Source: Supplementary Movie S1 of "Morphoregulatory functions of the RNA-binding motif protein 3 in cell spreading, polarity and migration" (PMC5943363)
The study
The authors lower RBM3 with an siRNA or raise it with an EYFP-RBM3 construct in cultured cells, including the B104 neuroblastoma line, and compare cell shape and movement with controls.

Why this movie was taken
It belongs to the live-imaging set on migration of B104 cells. 48 h after transfection, cells were replated on coverslips coated with 5 µg/ml fibronectin and filmed on a confocal microscope at 35–37 °C and 5% CO2. From the text and file order this is most likely the control condition (EGFP alone, green, filling the cell); the caption does not state the condition, and EYFP-RBM3 overexpression cannot be fully excluded. Single panel. Grey spheres appear to be Imaris tracking markers on tracked cells; thin coloured lines are their paths, with colour giving time along the path (white is the start). Lines are software overlays, not cell structures. The methods give one image every 5 min; 50 frames, no printed clock or scale bar.

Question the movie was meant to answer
How do individual cells change shape and position over time after replating?

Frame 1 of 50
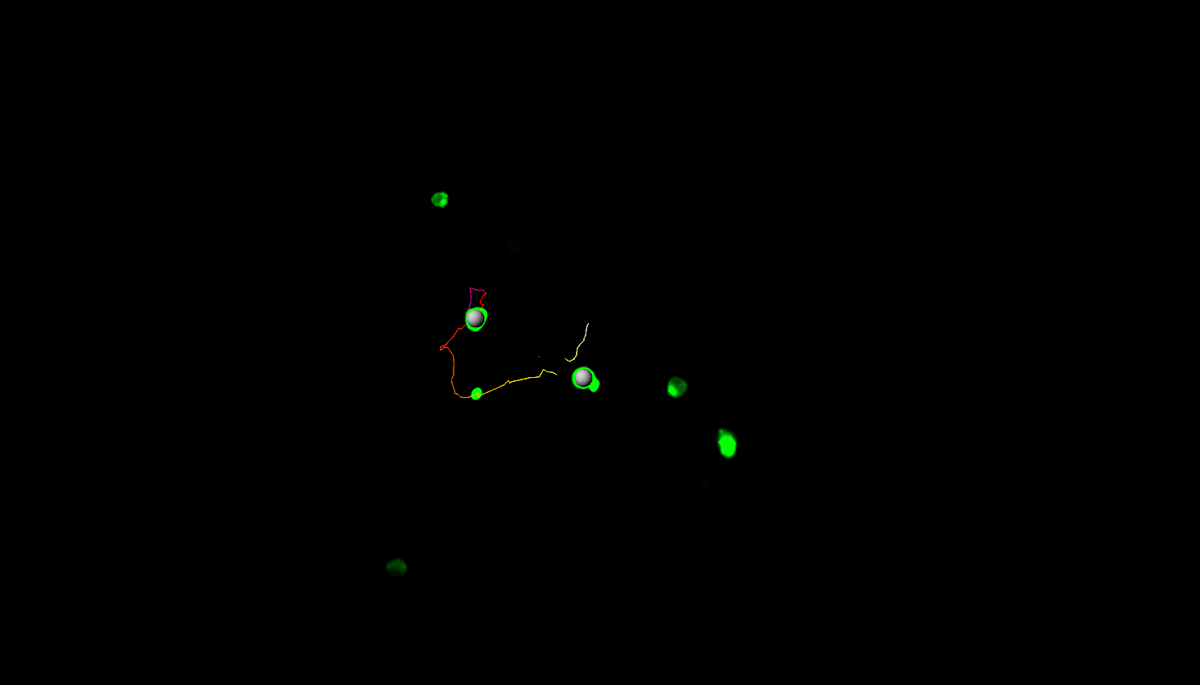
B104 neuroblastoma cells are meeting a fibronectin coat that they must grip before they can crawl. In adherent cells generally, integrins bind fibronectin and link it to actin. Rac- and Arp2/3-driven polymerisation then pushes the membrane outward, while myosin II contracts the cortex and retracts the rear. A cell that keeps one front travels persistently, whereas one whose fronts compete or collapse turns or stalls. The study asks whether levels of RBM3, an RNA-binding protein, alter this shape control. This film is probably the EGFP-only baseline, where the soluble filler reports cell outline rather than actin or adhesions.

At the start, most labelled cells are compact and rounded, with no broad lamella or long process, so cortical tension probably still dominates over spreading. Symmetry is not perfect, though: one marked cell carries a blunt lobe and the brightest unmarked cell is elongated with a small knob. These could be early protrusions or blebs; one frame cannot separate them. Very thin lamellae may also be too dim to show. Brightness varies widely between cells, as expected from uneven plasmid uptake. A small, smooth body between them could be a cell fragment or a small rounded cell. The paths are already drawn, so they are not yet evidence of movement.

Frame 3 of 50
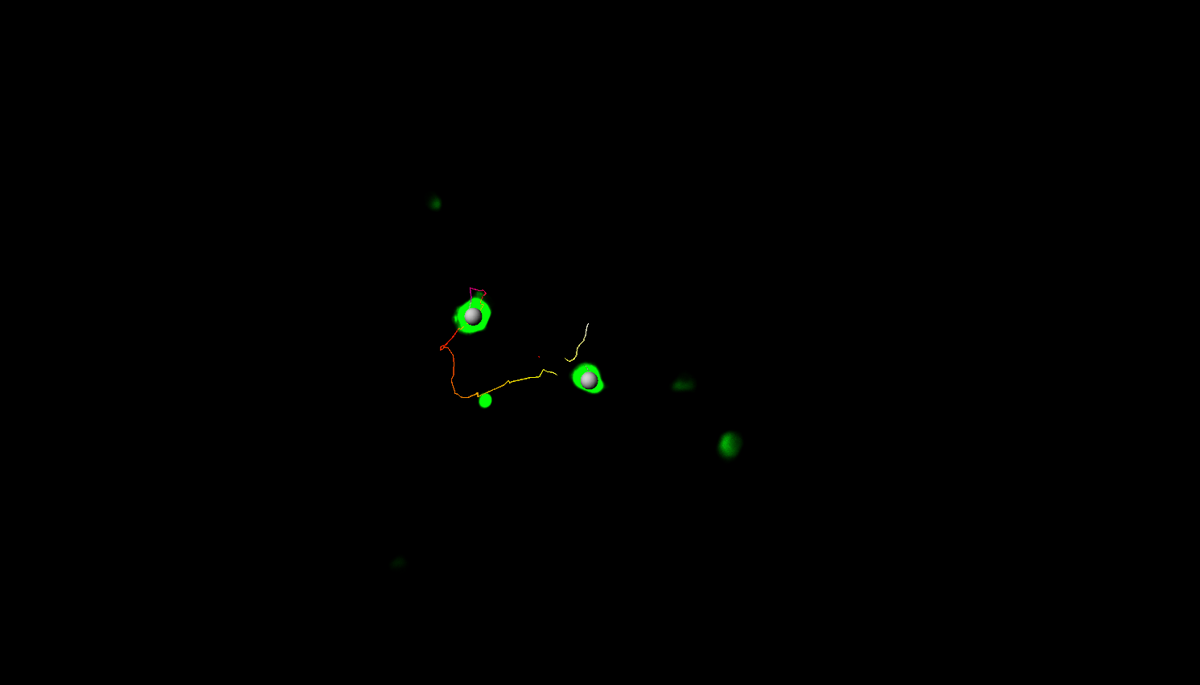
The two marked cells are testing their edges without yet committing to a direction. The upper marked cell pushes out a small knob facing its neighbour, which is gone five minutes later, when faint projections appear on other sides. Such turnover fits competing protrusions or pressure-driven blebs retracted by actomyosin; five-minute sampling cannot separate them. In the other marked cell, the lobe broadens and merges with the body, leaving a blunt bulge on the same side. That persistence makes a single short-lived bleb less likely, and the cell may be drawing its cytoplasm into an early front. Its centre shifts slightly that way, too little to call migration.

Both outlines enlarge, which could be early spreading, but the unmarked cells dim and blur together, so a focus change probably contributes, and their dimming need not mean EGFP loss. The small smooth body changes position but stays round, suggesting weak attachment rather than crawling.

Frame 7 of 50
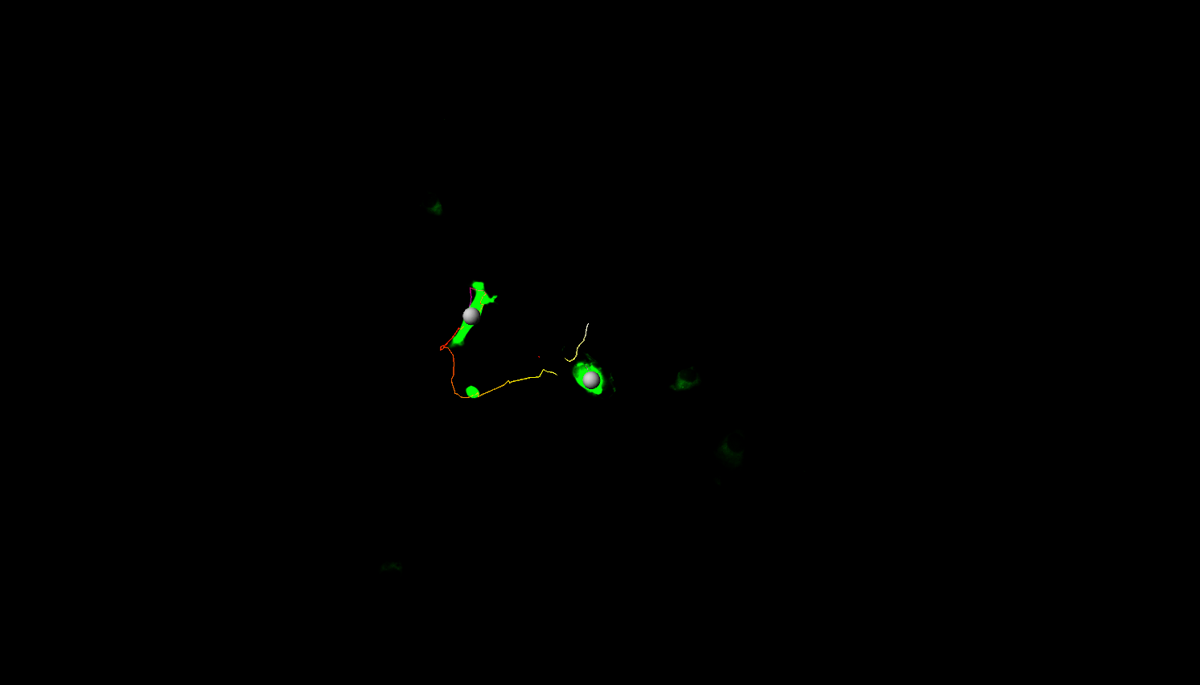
The upper marked cell breaks its round symmetry and becomes bipolar within about 20 minutes. It first stretches into an oval, then narrows into a spindle with protrusions at both ends; the end away from the small smooth body forks. Actin-driven protrusion and fibronectin adhesion at opposite poles, with myosin tension between them, probably draw the body out. Its centre barely moves, as expected if opposing fronts balance.

The other marked cell stays compact, but irregular thin patches appear around its edge, probably ruffles or parts of a thin lamella. Because they surround several sides, its blunt bulge now looks less like the sole front proposed earlier.

The sharper detail after frame 5 suggests a plane nearer the substrate, so some narrowing may be optical, but the elongation is real. Two unmarked cells now show dark, round interiors, perhaps vacuoles or nuclei; nuclear exclusion would be unexpected for freely diffusing EGFP. The small body drifts and becomes slightly less round, without clear protrusions.

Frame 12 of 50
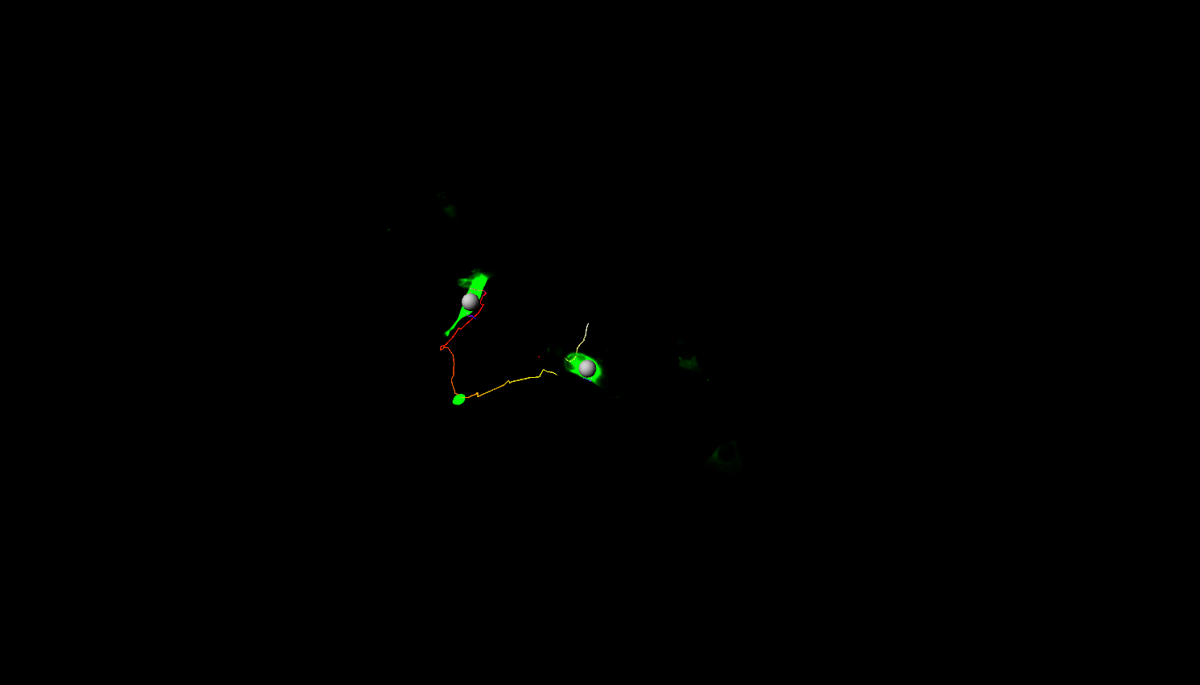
The upper marked cell resolves its two-ended tug-of-war into a front and a rear for now. Its end nearer the small smooth body narrows from a blunt pole into a thin tail, while the opposite end widens into a changing fan of ruffles and short branches. The body advances toward that fan, most clearly in the last five minutes, so the earlier balance of opposing fronts has broken. Actin polymerisation probably renews the front while myosin contraction draws in the rear. A bright speck beyond the tail is the tail's own tip, held by a thread that shows only in a brighter rendering of the same recording (Movie S2). It draws in until the tail ends in a knob, as expected when an adhesive tip lets go and its retraction fibre shortens.

The other marked cell also shifts modestly. Its thin, ruffled lamella gathers at its two ends, and the body moves with the one facing its neighbour, so the earlier many-sided ruffling is focusing there. The small body drifts and turns oval, still without protrusions.

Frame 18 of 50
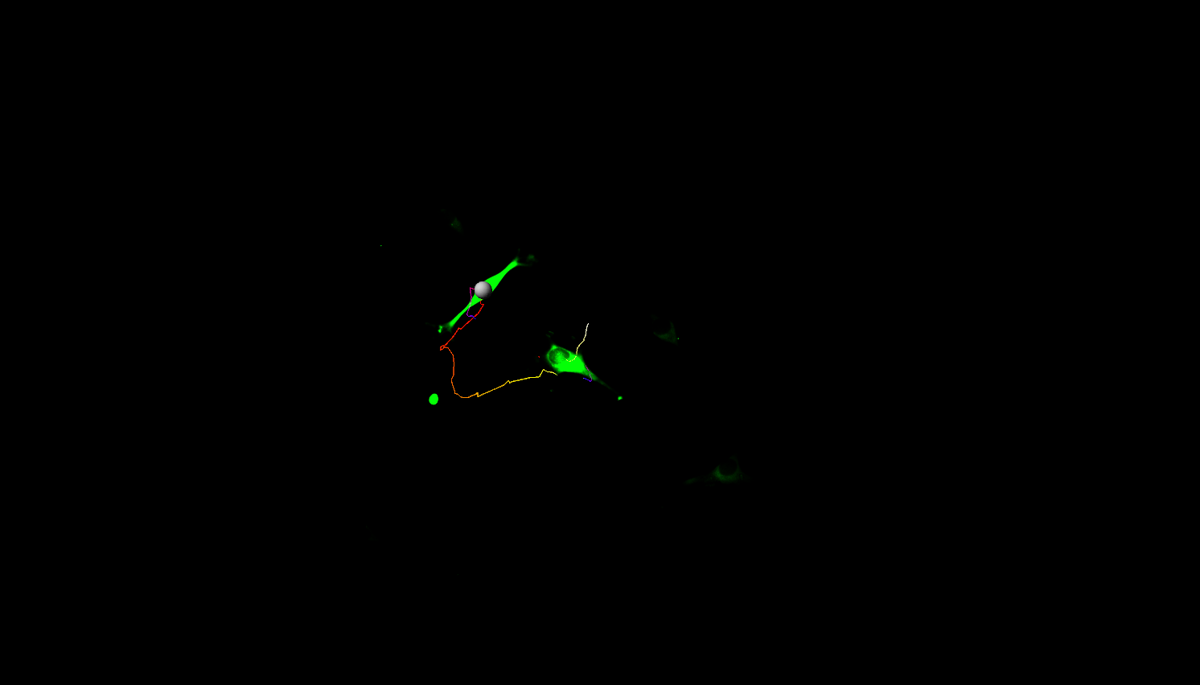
The upper marked cell, instead of retracting its tail, stretches into a long spindle, so my earlier front-and-rear reading was premature. Its broad fan breaks up: one corner extends into a leading process with a faint ruffling tip, while a side branch persists through frame 16 and is lost by frame 17. Losing that branch turns a three-pointed cell into a two-pointed one. The old tail tip hardly advances and splays into several short fingers, suggesting it still grips fibronectin while actin-driven extension continues opposite. The bright flecks there are part of this splayed tip.

The other marked cell now polarises, its broad, lamella-bearing end moving toward its neighbour as the opposite end draws into a thin tail. By frame 18 a bright bead sits on the tail. A faint tip continues beyond it, so the bead is a local swelling of cytoplasm rather than the anchor itself. The oval compartment in the broad end is probably the nucleus, though a vacuole remains possible. A dim unmarked cell also moves appreciably, showing that motility is not limited to bright cells.

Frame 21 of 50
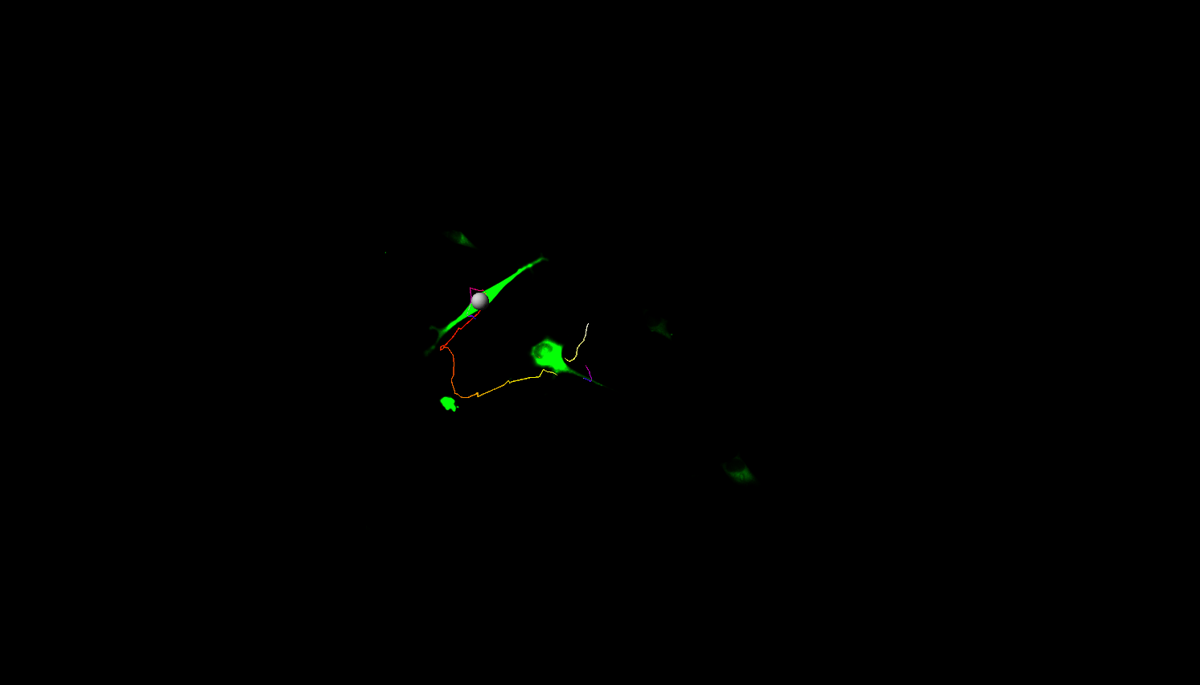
The upper marked cell returns to a tug-of-war and stretches further as both ends extend. Its old tail rebuilds a forked protrusion, confirming that this end was not a spent rear. The opposite process lengthens, but its ruffled tip thins to a narrow, slightly beaded neurite-like extension in the last five minutes. The cell body slips back toward the fork, so traction may be shifting there, though this is too small to call a reversal.

The other marked cell keeps its polarity: its nucleus-bearing broad end advances toward its neighbour while the tail is drawn out longer and thinner. The bright bead on the tail moves toward the body, but the faint tip stays behind and the tail still lengthens. The bead is therefore cytoplasm shifting along a tail that still grips, not the tip letting go. A dim cell farther away does lose its long process, between frames 19 and 20, and brightens as it becomes more compact, although focus may contribute.

The small round body turns angular, then lobed, after frame 19, and its outline area roughly doubles. It could be a small cell or fragment beginning to protrude, or blebbing during death.

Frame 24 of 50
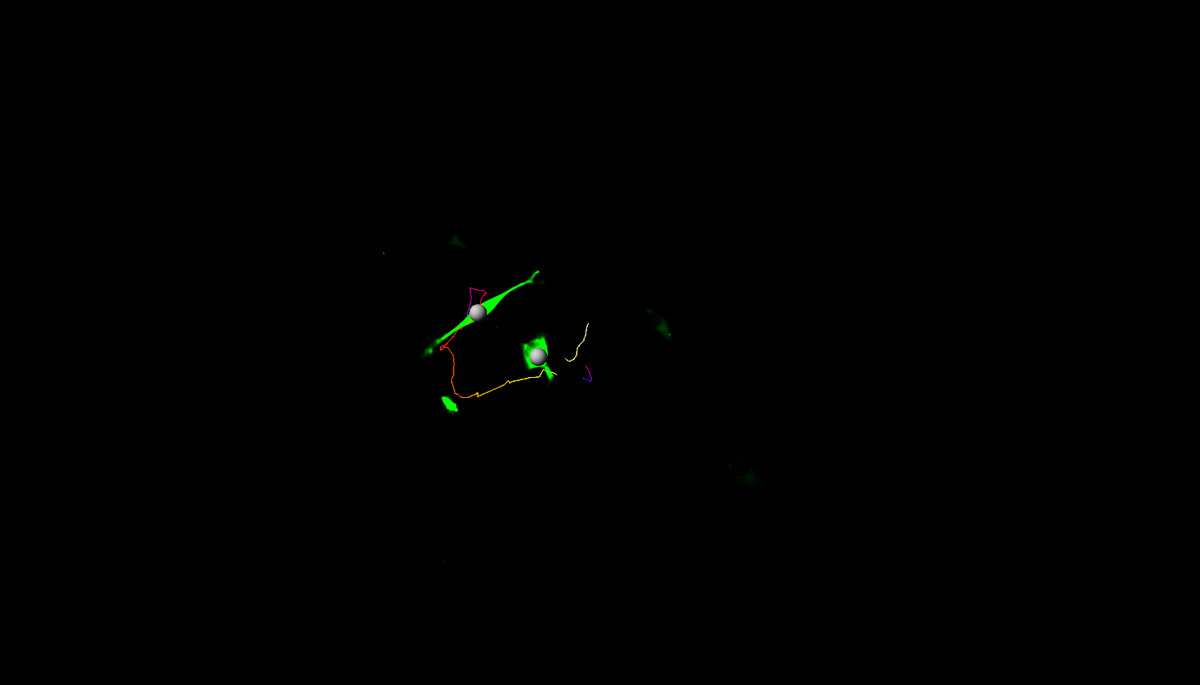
The second marked cell lets go of its rear. Its long tail, which had been stretching until frame 21, loses about half its reach within five minutes and the rest within the next five. This abrupt course fits adhesion failure followed by elastic and myosin-driven recoil. Its body shifts modestly away from the old tail, but a spike already visible beside the tail base before release is followed by a stubby process pointing a different way. That makes a separate protrusion more likely than mere tail remnant. Faint arms reach out from several other corners as well, clearest in the brighter rendering (Movie S2), so the cell is multipolar and losing its tail has not yet produced a single front.

In the upper cell, the body moves back toward its old tail again in the last five minutes, strengthening the hint of reversal. The fork there collapses into one bulbous tip that holds its ground, while the opposite process narrows, shifts sideways and splits at its end. Probably that far end is losing grip as the cell pivots on the firmer one.

The small body smooths into an oval, so its lobes were transient and its identity stays unresolved.

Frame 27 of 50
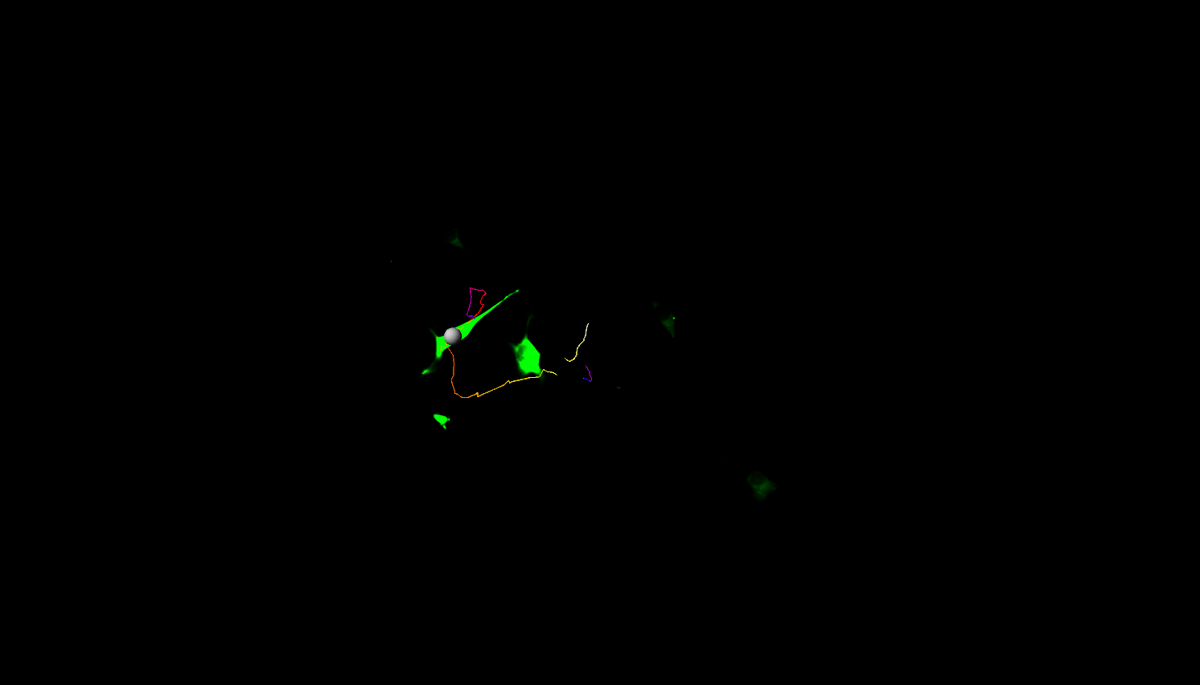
The upper cell has now reversed polarity, so the tug-of-war is settled for the moment in favour of its old tail. The bulbous tip there broadens into a wedge, then into a branched front with diverging points. The body does not glide: it lurches toward that front by about one starting cell diameter in the first five minutes, nearly stops in the next five, then advances again by about half a diameter. Such a jump suggests stored tension released as the far end weakened. The opposite process fades to a thread near its end by frame 25 and has shortened by frame 27, becoming the new rear. Probably actin-driven protrusion and fresh fibronectin adhesions now concentrate at the fork, while myosin pulls in the weaker end. The far process had also been lying across a very dim neighbour, visible only in the brighter Movie S2, and that contact could have weakened it.

The second cell slows but stays multipolar. Its stubby process dims and thins without disappearing, and the body fills out into a polygon as a faint, thin process extends from the opposite corner. Losing its marker means only that tracking ended.

The small body becomes triangular with short points while drifting, which favours a small motile cell or active fragment over inert debris; blebbing is not excluded.

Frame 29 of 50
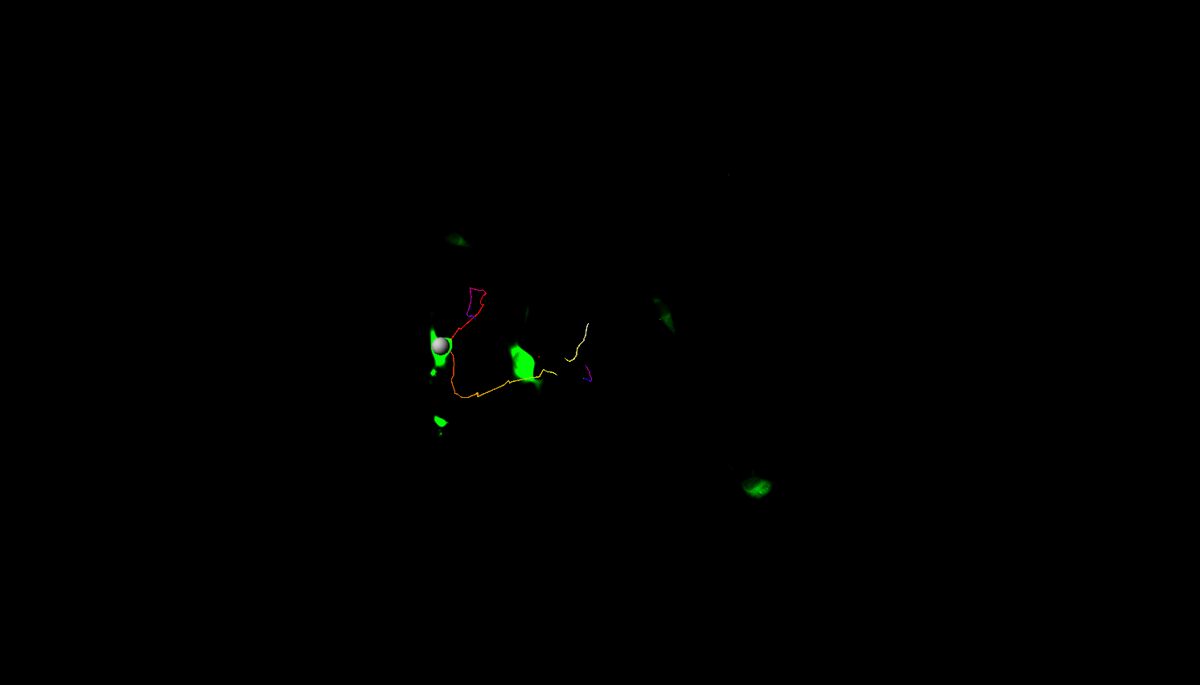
The upper cell completes its reversal by releasing its new rear. The long process loses most of its length within five minutes, its blunt tip fitting cytoplasm gathered during recoil, and the remainder joins the body by the next time point. This is much faster than the body's advance, so detachment from fibronectin followed by elastic and myosin-driven recoil is likely. The body moves on toward the former fork, but the fork's two branches part company. One stays nearly in place ahead as a knob joined by a link too thin or dim to see, while the other is left pointing backward as the body passes it. A faint ruffle also appears on the flank beside the knob. The cell is now compact, with its next direction open.

The second cell shifts modestly away from its thin process, which lengthens and then shows only as a separate faint segment. The segment is still part of the process, whose stalk is too dim to see here. The opposite corner's older stubby process broadens into a thin fan, perhaps a trial front.

The small body smooths again and trails a short row of beads, perhaps a thin tether or shed fragments.

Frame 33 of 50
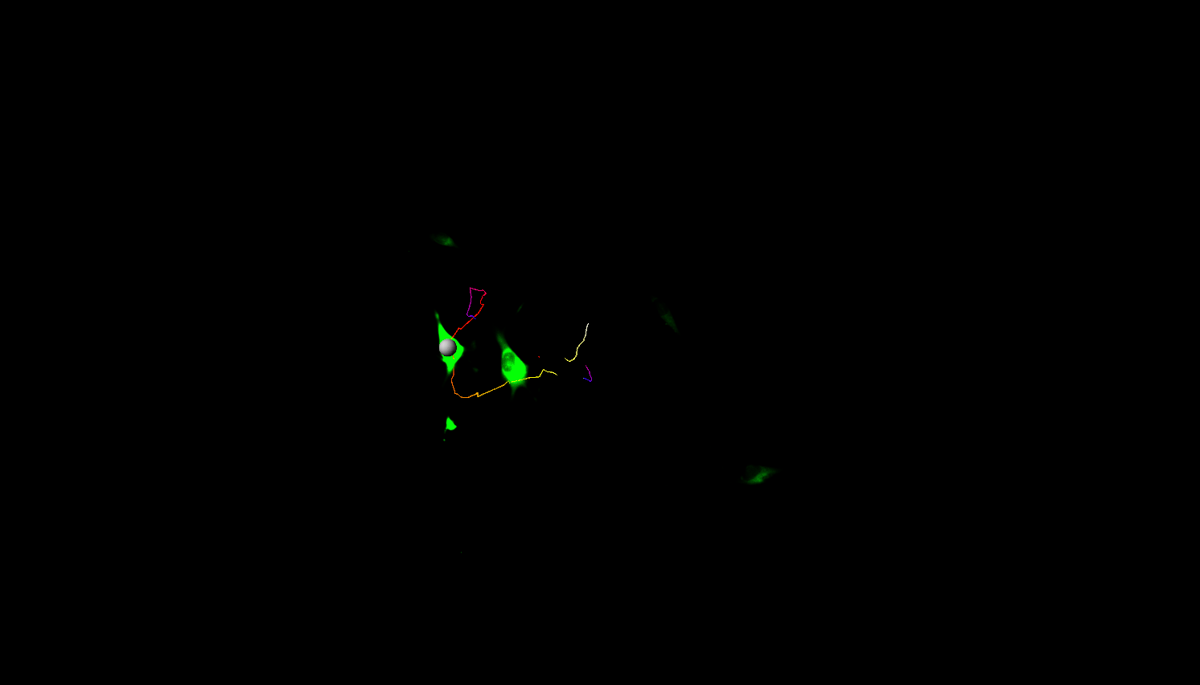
The upper cell breaks up the front that drew its reversal and redistributes protrusion around its edge. The detached-looking knob is gone within five minutes, probably reeled in. That end then makes short spikes, reduced to a single point by frame 33. The fork's other branch, now pointing backward, lengthens until frame 31, then shortens slightly while thickening and gaining a knobbed tip. Faint ruffles come and go from frame 30 on the flank facing its neighbour, and by frame 33 the body bulges into a corner there and edges that way, perhaps a third direction. The body makes little net progress meanwhile, as expected while several protrusions compete.

The second cell shifts modestly toward the upper cell and becomes more bipolar: a faint process thickens at one corner, while its trial fan narrows into spikes rather than becoming a front. The separate segment lies on a second, thinner thread rising from beside the thickening process, so the cell is holding two extensions on that side. The oval compartment sharpens and shows internal spots, favouring a nucleus with nucleoli; its dimness remains unexpected for free EGFP.

The small body becomes pointed. Its speck moves outward ahead of it and the gap widens, which fits a tether being paid out rather than a passenger fragment.

